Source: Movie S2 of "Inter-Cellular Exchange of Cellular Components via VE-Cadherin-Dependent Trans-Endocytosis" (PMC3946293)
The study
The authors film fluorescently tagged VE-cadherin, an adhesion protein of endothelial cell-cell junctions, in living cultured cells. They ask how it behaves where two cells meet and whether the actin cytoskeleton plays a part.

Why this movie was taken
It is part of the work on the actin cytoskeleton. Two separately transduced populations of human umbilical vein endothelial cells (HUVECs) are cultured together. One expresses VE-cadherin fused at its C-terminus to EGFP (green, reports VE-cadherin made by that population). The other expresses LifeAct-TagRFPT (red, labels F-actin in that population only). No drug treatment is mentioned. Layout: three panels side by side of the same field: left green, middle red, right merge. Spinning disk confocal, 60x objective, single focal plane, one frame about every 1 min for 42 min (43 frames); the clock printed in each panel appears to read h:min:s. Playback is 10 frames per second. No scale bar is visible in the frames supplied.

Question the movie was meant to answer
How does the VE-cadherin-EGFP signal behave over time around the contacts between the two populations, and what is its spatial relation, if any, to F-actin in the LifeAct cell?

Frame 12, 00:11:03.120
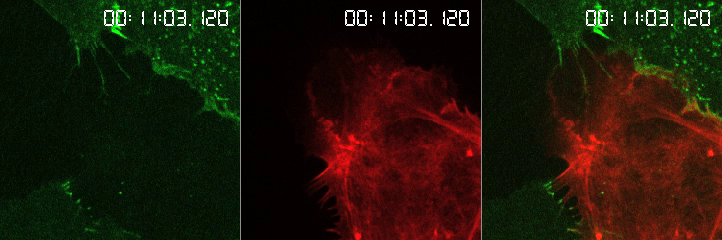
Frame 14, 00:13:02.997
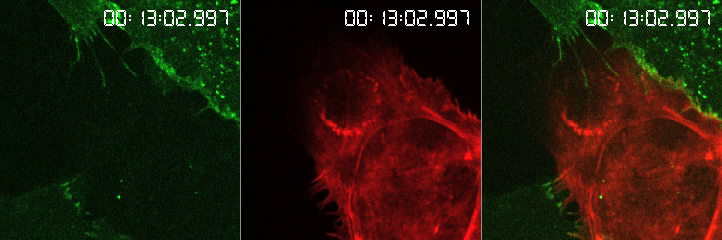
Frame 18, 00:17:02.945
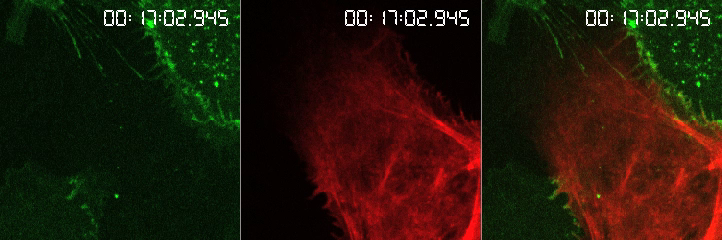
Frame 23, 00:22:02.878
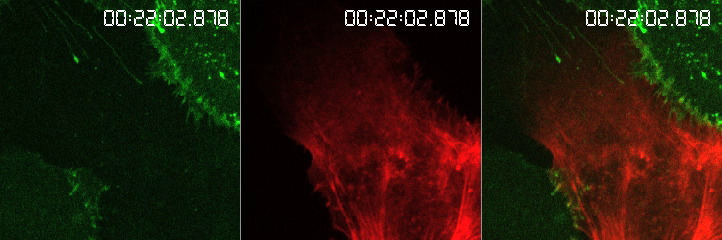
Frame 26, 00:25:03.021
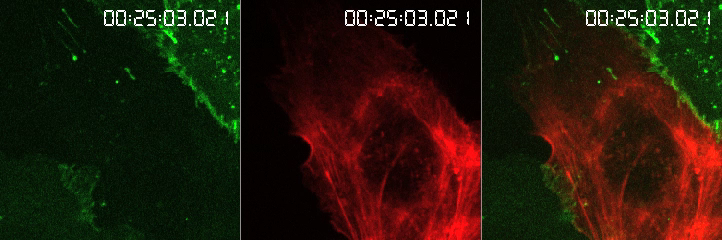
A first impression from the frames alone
A released actin fibre shrinks onto the stationary EGFP spot, and the spot starts its inward run once the fibre is gone. Seen: from 13 to 16 min the curved fibre loses its upper part and its remnant shortens and slides down to about where the EGFP spot sits; at 15 min the spot lies in line with and just beyond its lower end, and at 16 min the last piece is almost on the spot. The spot has barely moved since about 7 min. The fibre is gone by about 17 min, and the spot then runs inward over the next three minutes while nearby actin hardly shifts. Inference: the spot may be a neighbour-derived adhesion remnant or vesicle held at the fibre's anchor, and loss of the fibre may free it. The earlier notes treat fibre and spot separately. It is one event and may be coincidence in a single plane.

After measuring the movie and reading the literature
Spot runs as actin fibre and neighbour edge rearrange
In one event in one cell, a speck of adhesion protein from a neighbouring cell sat almost still while an actin fibre slid past it and shrank, then ran about 10 micrometres; because a sheet of the neighbouring cell closed in on the speck within the same minute or so, this does not show that the fibre had been holding it.

First, what could not be tested. Whether the fibre held the spot needs severing, z-stacks and many events; none is possible here, and no other opened movie has an actin label (0 of 3). The one test available, looking for another change at the same moment, found one.

The timing is real in 1 of 1 event. A green spot inside the LifeAct cell stays within about 5 x 10 px from frame 7 to frame 17, then steps 7, 16, 12 and 12 px per minute, about 10.6 um net (scale from Fig 5A). Over frames 14-17 the bright part of the fibre shortens from 27 to 11 px and its lower end slides down to the spot's height. Registration and frame order are sound.

The geometry differs from the description. The fibre passes beside the spot, 10, 6, then 3.5 px away, and in frames 15-16 continues to the bundle at the cell's left edge. It comes to a spot that was already still. A remnant remains in frame 17, and an automatic ridge score does not confirm a clean disappearance.

Two things were missed. A dimmer spot beside the same fibre leaves in the same minute; this favours some shared local cause and is evidence against a purely random pause. And the neighbouring cell's faint EGFP sheet spreads into this corner: with spots masked, its distance to the spot is 23, 14 and 13 px in frames 15-17, then within 5 px in frames 18-20. Green next to the spot is clearly raised only in frame 19, so the match to the onset is within about a minute. The spot is 10 px clear of the sheet by frame 21, and in Movie S3 a sheet passes close to spots without an obvious run, so pushing is unproven too.

During the run most local actin moves little, and the fibre end had earlier slid the opposite way. Transport on unlabelled microtubules is an inference. Endosomes commonly rest and run. Actin tethers holding peripheral endosomes are established, and lamellipodia overlapping a neighbour are familiar in endothelium.

The paper reports F-actin association and pulling, shown for another protrusion in this field. It does not mention this run.

Conclusion: one event, timing seen, geometry corrected, cause untested and confounded. An ordinary rest and run during local rearrangement is the best guess, at about even odds.

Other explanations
1. Fibre or cortex release (first reader). About 20%, 1 event. For: order of events; fibre axis within 3.5-3.9 px of S1 and S2 in frame 16; both leave after it fades. Against: axis runs past S1 to the edge bundle; fibre approaches S1 (10.2, 5.9, 3.5 px) although S1 was still since frame 7; remnant in frame 17. Untested: attachment.

2. Neighbour's lamella pushes, carries or signals to the spot. About 20%, 1 event. For: masked S1-to-sheet distance falls from 13 to within 5 px between frames 17 and 18 and stays there to frame 20. Against: green beside S1 is clearly raised only from frame 19; S1 is 10 px clear of the sheet in frame 21 and had just moved 12 px; S2's site was still about 6 px away in frame 18; in Movie S3 frames 10-11 a sheet passes close to spots with no obvious run (by eye). Untested: contact in z.

3. Identity swap or focal change. About 10%. For: 1 min sampling, single plane, S1 missing in frames 22-23, S1 intensity varies about two-fold. Against: the brightest spot nearby in each of frames 17-21 on a mostly smooth path.

4. Misregistration or repeated frames: rejected.

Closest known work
Nearest opened: PMC2533098, myosin-Vb as a dynamic tether holding peripheral endosomes in actin against retrograde transport. Same: actin restraint followed by release. Differs: transferrin cargo in HeLa, motor perturbation, no single fibre watched vanishing. What would be left as new is only the cargo (trans-endocytosed VE-cadherin) and the pairing with one visible fibre, in one event and untested.
Others opened:
- PMC5469940: MYO6 tethers APPL1 endosomes to cortical actin; loss gives perinuclear accumulation.
- PMC3167862: endosomes alternate rests and dynein-driven inward runs.
- PMC4071412: review of tethering and hand-off.
- PMC3098849: actin and endosome movement.
- PMC7815704: intermittent lamellipodia overlapping neighbours at endothelial junctions, like the EGFP sheet.
- PMC3946293 (source): actin association and pulling, not release.
Abstract only: PMC5557494, cross-over endocytosis of claudins.

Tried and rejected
- Sheet front by row profiles was contaminated by the spots; first segmentation crashed at frame 16; the second gave 0 px in frames 18-20 but included S1's own light. Repeated with spots masked, which weakens "exactly at onset" to "within about one frame".
- Automatic ridge maximum jumped between fibres; replaced by a hand-seeded trace and line fit.
- Linear-ridge score failed to separate fibre-present from fibre-absent frames; not used.
- Block matching gave unreliable vectors in several windows (e.g. 13 to 14, 16 to 17, 19 to 20).
- Step background is biased (18 px cap, sheet mask, tracks of 5 or more frames).
- Movie S1 speeds give no actin pairing.

